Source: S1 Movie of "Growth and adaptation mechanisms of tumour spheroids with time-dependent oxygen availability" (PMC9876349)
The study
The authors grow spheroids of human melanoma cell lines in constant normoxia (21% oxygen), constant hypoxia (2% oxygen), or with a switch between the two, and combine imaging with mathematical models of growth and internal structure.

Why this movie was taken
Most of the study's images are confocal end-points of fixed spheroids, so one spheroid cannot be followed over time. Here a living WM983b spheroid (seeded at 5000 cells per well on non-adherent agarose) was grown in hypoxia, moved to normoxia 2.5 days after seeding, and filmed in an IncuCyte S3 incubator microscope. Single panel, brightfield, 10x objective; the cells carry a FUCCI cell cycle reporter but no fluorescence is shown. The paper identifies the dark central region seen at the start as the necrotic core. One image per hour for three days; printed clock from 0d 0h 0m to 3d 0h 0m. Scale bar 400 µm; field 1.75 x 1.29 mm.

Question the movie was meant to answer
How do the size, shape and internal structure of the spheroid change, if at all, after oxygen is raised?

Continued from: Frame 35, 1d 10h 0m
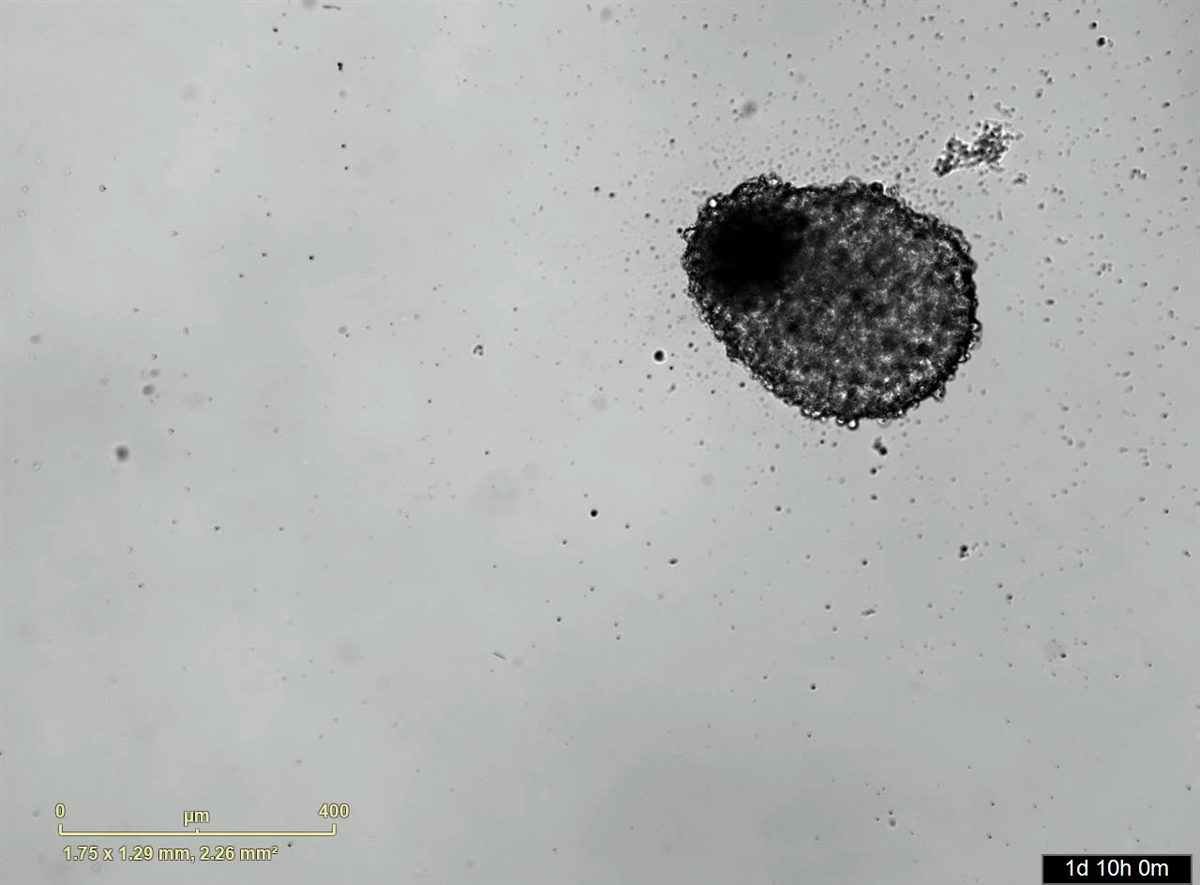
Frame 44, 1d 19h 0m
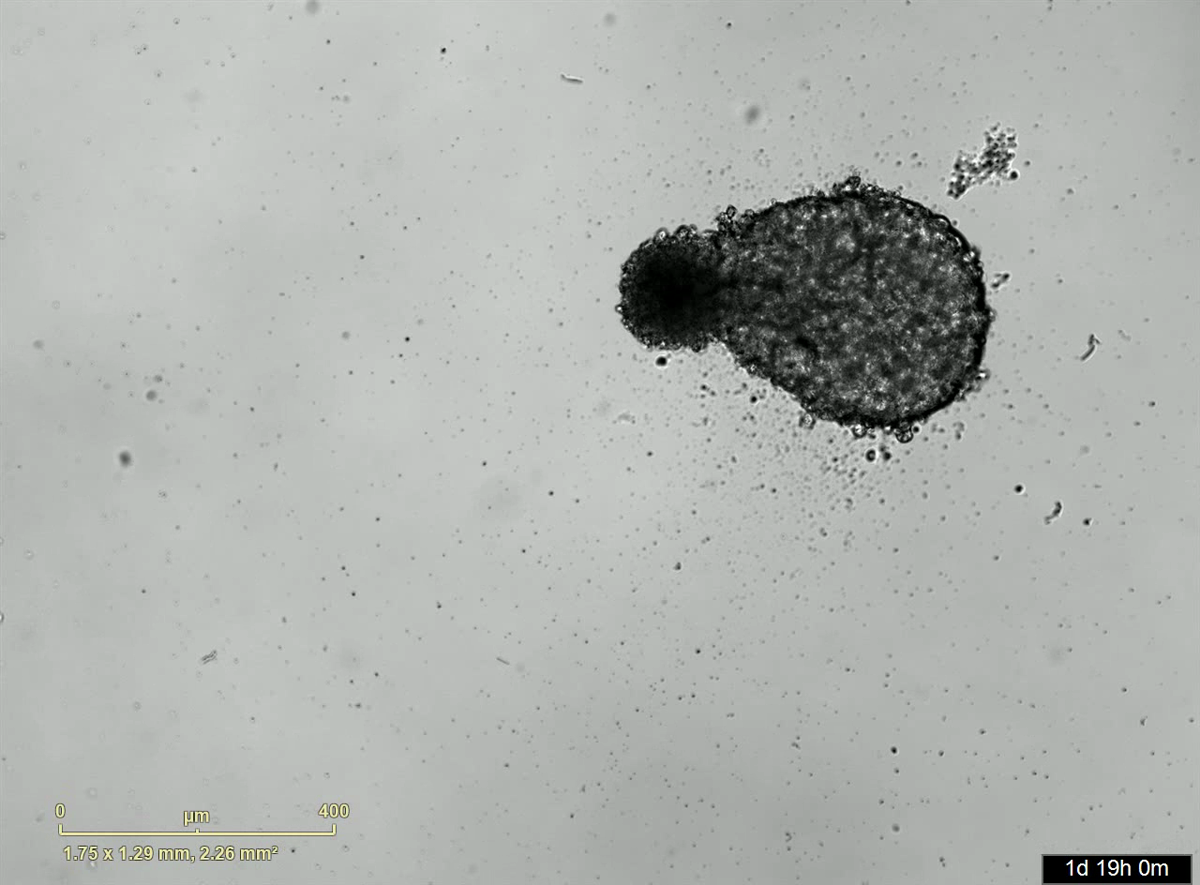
The spheroid is sorting itself into two lobes, with living tissue squeezing the dead core out of the main mass in a bud. Until 1d 13h it stays ovoid. The notch deepens at 14h, the core-bearing lobe juts out by 16h, and later lengthening is slower, with total length rising from about 455 to 550 µm. The main mass stays near 340–350 µm wide, while projected area rises about 15% and volume, if the body is round in cross-section, by some 10%. Reshaping therefore dominates, with growth continuing alongside it. The progressive notching on both sides of the core makes tilt alone an unlikely explanation.

Living cells probably maximise contact with one another and round up, excluding dead material they grip poorly. The core has not come away: the 165–175 µm lobe remains broadly joined to the body and turns with it. Its margin is rough and beaded over about 20 µm and lacks the smooth outline of the main mass, so it may be a thin living cover or the bare edge of the dead mass itself. Dark streaks in the neck could be trailing dead material or compressed tissue. The core looks more diffuse and, for the first time, its centre lets some light through. Less overlying tissue or loosening contents could cause this; fine particles beneath the neck do not prove leakage.

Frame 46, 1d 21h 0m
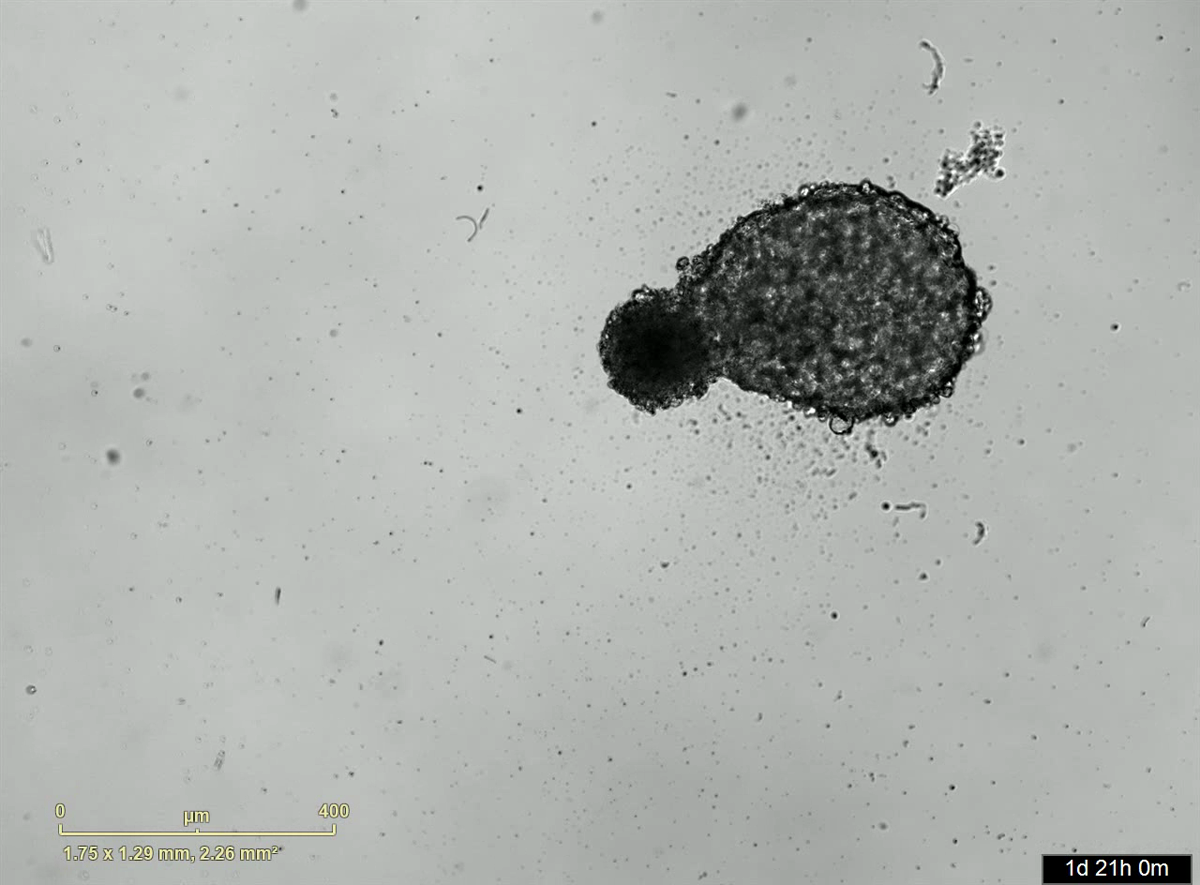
The living tissue continues to round up and is pinching the dead core into a more distinct bud. The neck narrows from about 180 to 150 µm and total length rises from about 555 to 580 µm, mostly between 20h and 21h, while the lobe stays about 175 µm across and the main mass near 345 µm wide. The core is therefore being set apart without the lobe swelling, and the two hours are too short to show growth. The notch on the flank that was still shallow sharpens at 21h. The axis also swings about 10° one way, then 25–30° back, so a roll may be exposing that notch and exaggerating the speed.

The dark streaks in the neck have faded and the core meets the paler tissue at a cleaner boundary, probably because living and dead material are sorting further. The core's centre is a little paler again, while the living tissue is not. A rough, beaded edge still bounds the lobe and no core material visibly escapes. A glassy body of about 30 µm now bulges from the main mass, more likely a bleb or swollen cell than a division.

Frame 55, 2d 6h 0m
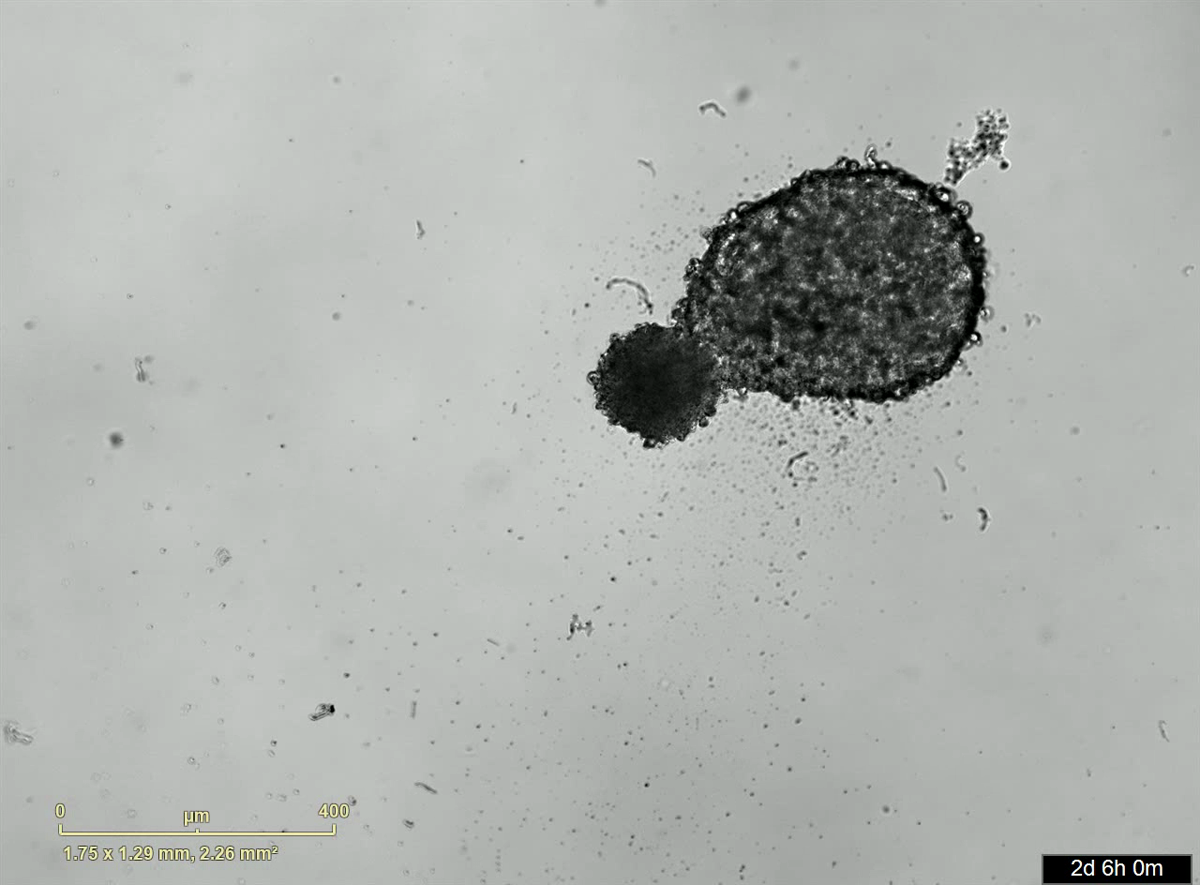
The dead core now sits outside the main body of living tissue, as the smaller half of a snowman, but a broad neck still joins the two. The neck narrows gradually from about 150 to 120–130 µm, still some two-thirds of the lobe's width, and total length rises from about 580 to 615 µm, mostly between 1d 23h and 2d 1h. The axis then swings about 30° while the neck stays narrow, so the constriction is probably not just a matter of viewing angle. The main mass also loses much of its taper toward the core and gains a blunt shoulder, as expected if its living cells pull together like a cohesive fluid, although the swing may simply have exposed another side. It is near 350–360 µm wide, and the whole outline has gained about 6% in area over nine hours, so slow growth continues.

The core lobe is rounder, about 185 µm across, and more evenly opaque, having lost its darkest centre. The living tissue beside it has not brightened and the lobe has not shrunk, so a general change in focus or lighting is an unlikely cause; its contents may be loosening or losing dense material. A rough, beaded edge remains, but whether it includes living cells is unclear. Glassy bodies come and go along the living margin, and no burst of core material is visible.

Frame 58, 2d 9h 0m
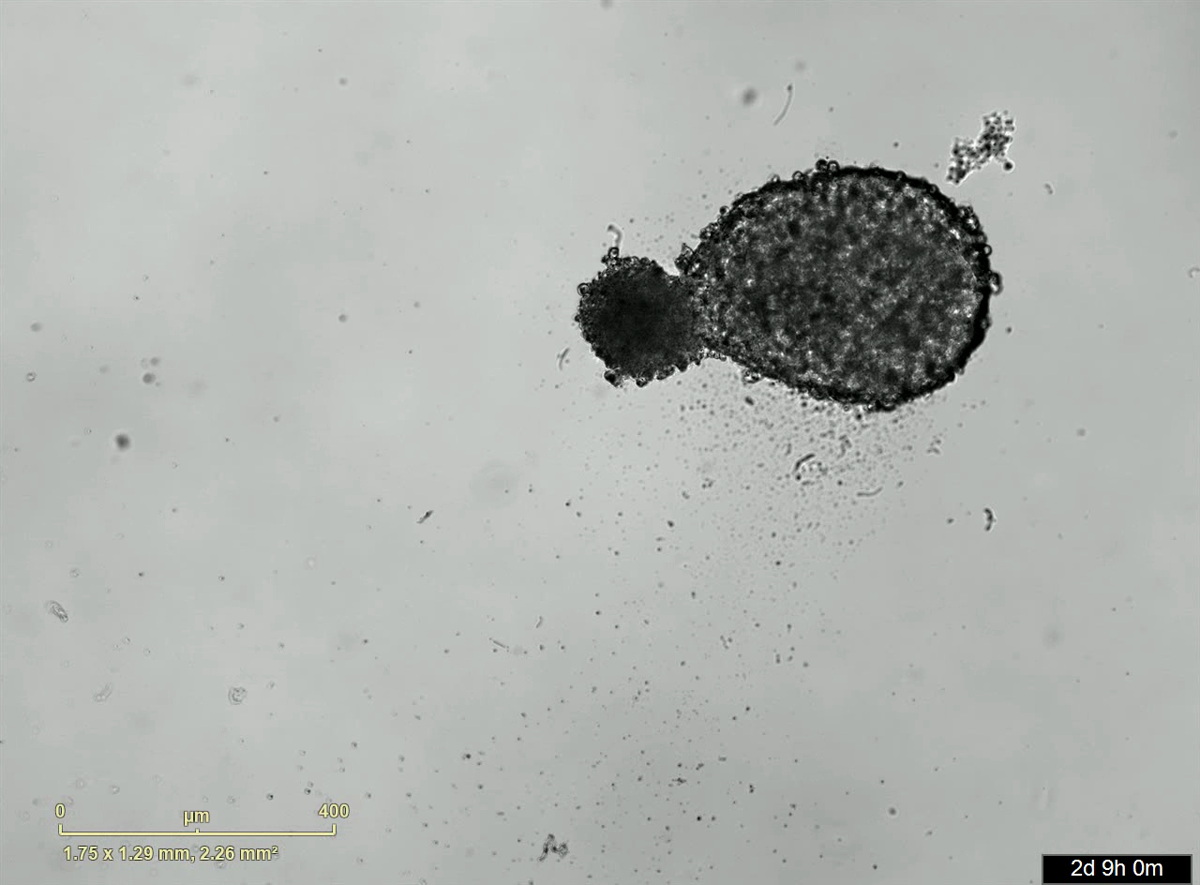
The separation of living tissue from dead core has paused: the living mass still holds the core lobe rather than letting it go. The neck stays near 120–130 µm, the core lobe about 180 µm across and the whole body roughly 620 µm long. The living mass is perhaps 350–360 µm wide, so growth over these three hours is within the uncertainty.

Between 8h and 9h the core–tissue axis swings about 15–20°, and the lobe now lies more in line with the living mass, which tapers smoothly toward it. The blunt shoulder of three hours before has therefore not lasted and was probably at least partly a matter of viewing angle. A roll explains this best, though cells around the neck could also be rearranging. A cohesive living mass would tend to narrow the neck, so the stall suggests that remaining cell contacts or matrix there resist pinching, though this is a guess. A rough, beaded edge still bounds the lobe, and no core material visibly escapes.

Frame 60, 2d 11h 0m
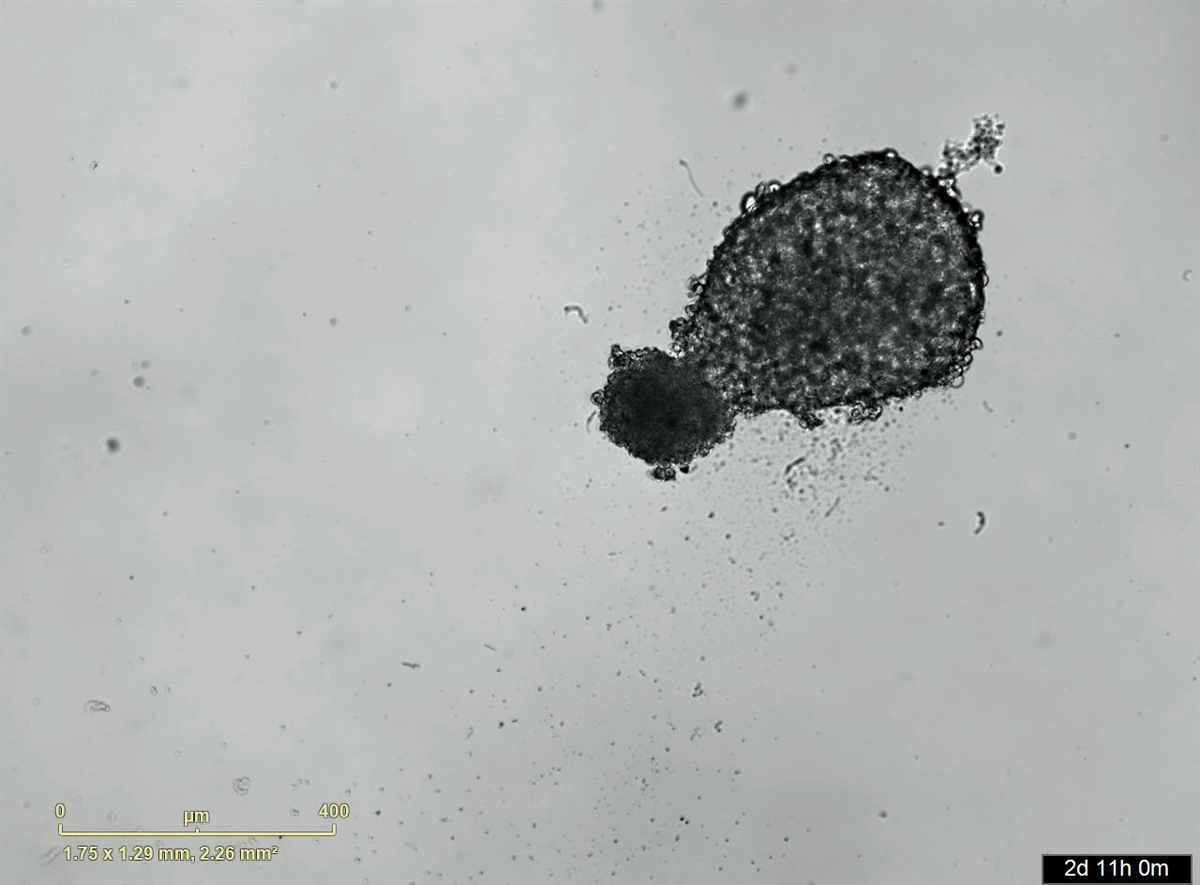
The living tissue still holds the dead core, and the separation has made no further progress. Little changes until 10h; then by 11h the core–tissue axis swings about 25°, with the two lobes turning together, so the neck still transmits force between them. The neck reads about 120–135 µm, no narrower than before, and the core lobe about 175–200 µm. The living mass now shows a flattened flank and a blunt corner and looks broader, perhaps 380 µm instead of 355. Such a jump within an hour points to a roll exposing another side rather than growth.

The living mass, already as wide as the whole spheroid at the switch, shows only mottling and no discrete opaque centre. That fits oxygen reaching deeper at 21%, though brightfield cannot exclude a small or early necrotic zone, and a new core may take longer to form.

The turn brings the far pole against a stationary clump of loose cells; whether they adhere is unclear. No core material visibly escapes.

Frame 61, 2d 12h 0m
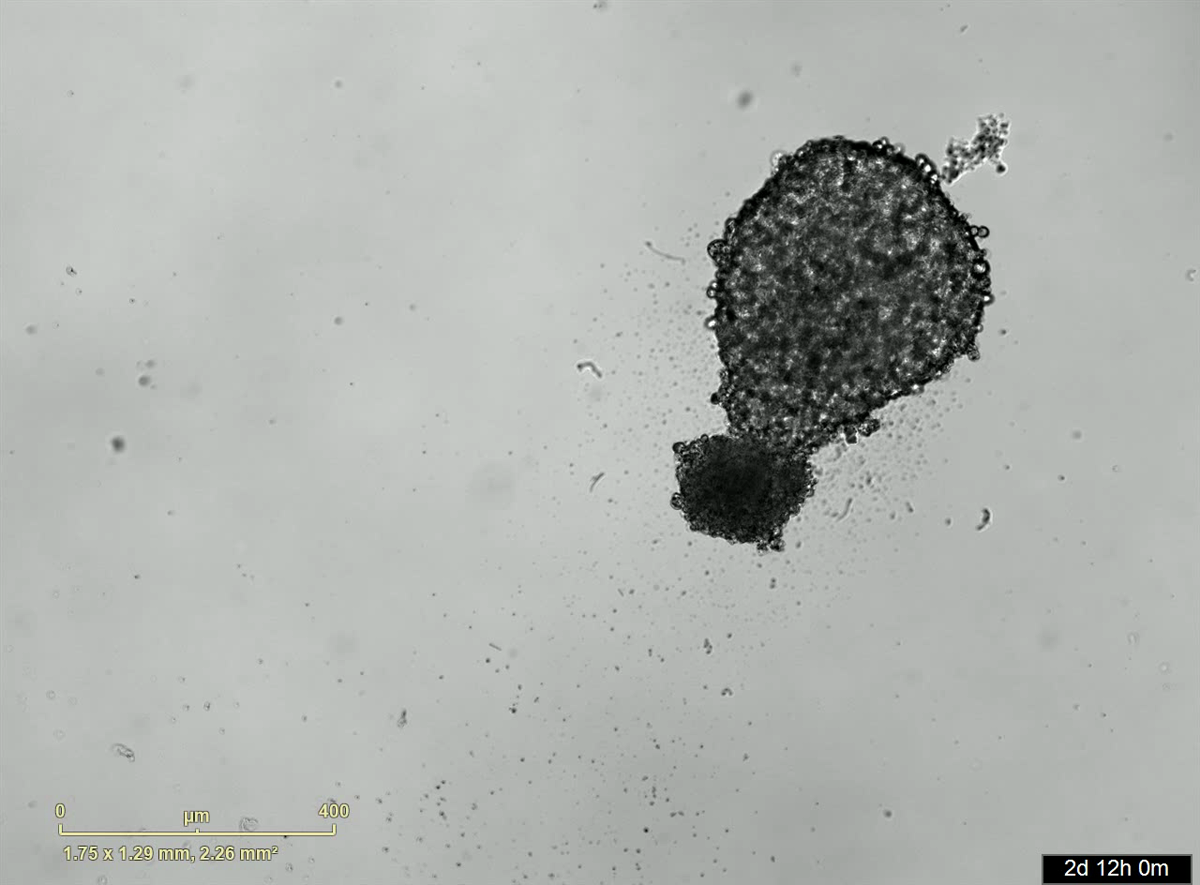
The living tissue again turns with the dead core without releasing it. The core–tissue axis swings a further 25–30° while the living mass stays almost in place, sweeping the core lobe through about 165 µm, so the joint between them still carries force. The neck remains near 115–130 µm and the whole body roughly 610–630 µm long, giving no clear pinching or growth. The core lobe looks squatter, about 200 by 160 µm, more likely through tilt than loss, and its beaded margin is unbroken.

Fragments near the spheroid circle in the same direction, less so farther out, while distant ones hardly move. Flow across the whole well would not give that pattern. The turning body probably drags the nearby medium, although a local eddy could turn both; whether the cells power the rotation cannot be told.

The clump touching the far pole stayed put as the surface slid past, so it had not adhered firmly. The living mass remains 370–400 µm wide, mottled and without a new opaque centre.

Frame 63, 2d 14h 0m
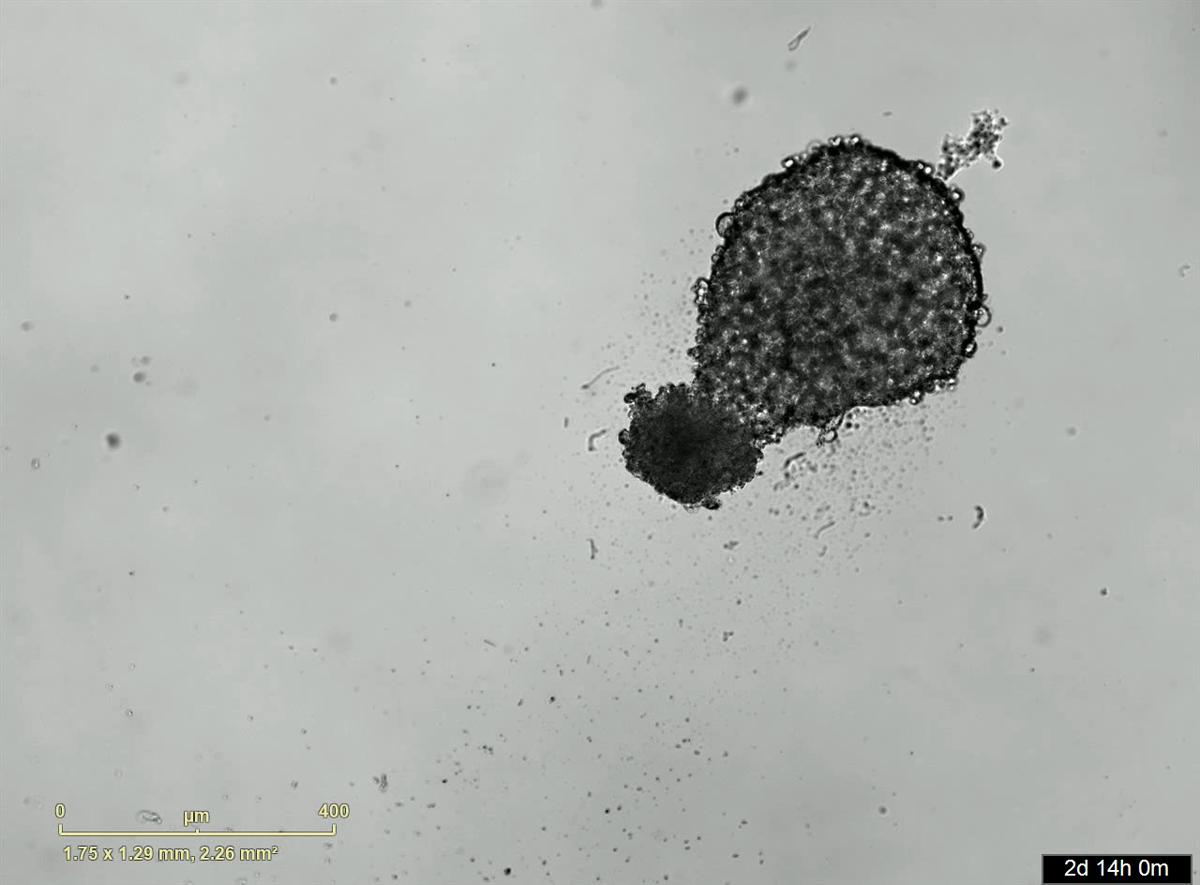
The dead core is still held by the living tissue and has not been pinched further. The neck remains about 120–130 µm wide and the whole body roughly 610 µm long. The core–tissue axis turns only about 10–15°, slower than the last swing, and two small cell knobs on the core lobe turn by about 10° with it, keeping their spacing. The lobe therefore moves almost rigidly with the living tissue, so the connection still resists twisting.

The living mass loses its straight taper on one flank and gains a blunt shoulder. Similar shoulders proved transient, so a partial roll is at least as likely as tissue rounding up. It stays about 400 µm wide, without a discrete new opaque centre. A glassy body of about 25 µm appears on the opposite flank, probably a bleb or swollen cell.

Fragments beside that flank drift roughly 100 µm against the spheroid's turn, and some distant ones move too. This weakens my suggestion that the body drives the nearby medium; broader flow better explains the present drift.

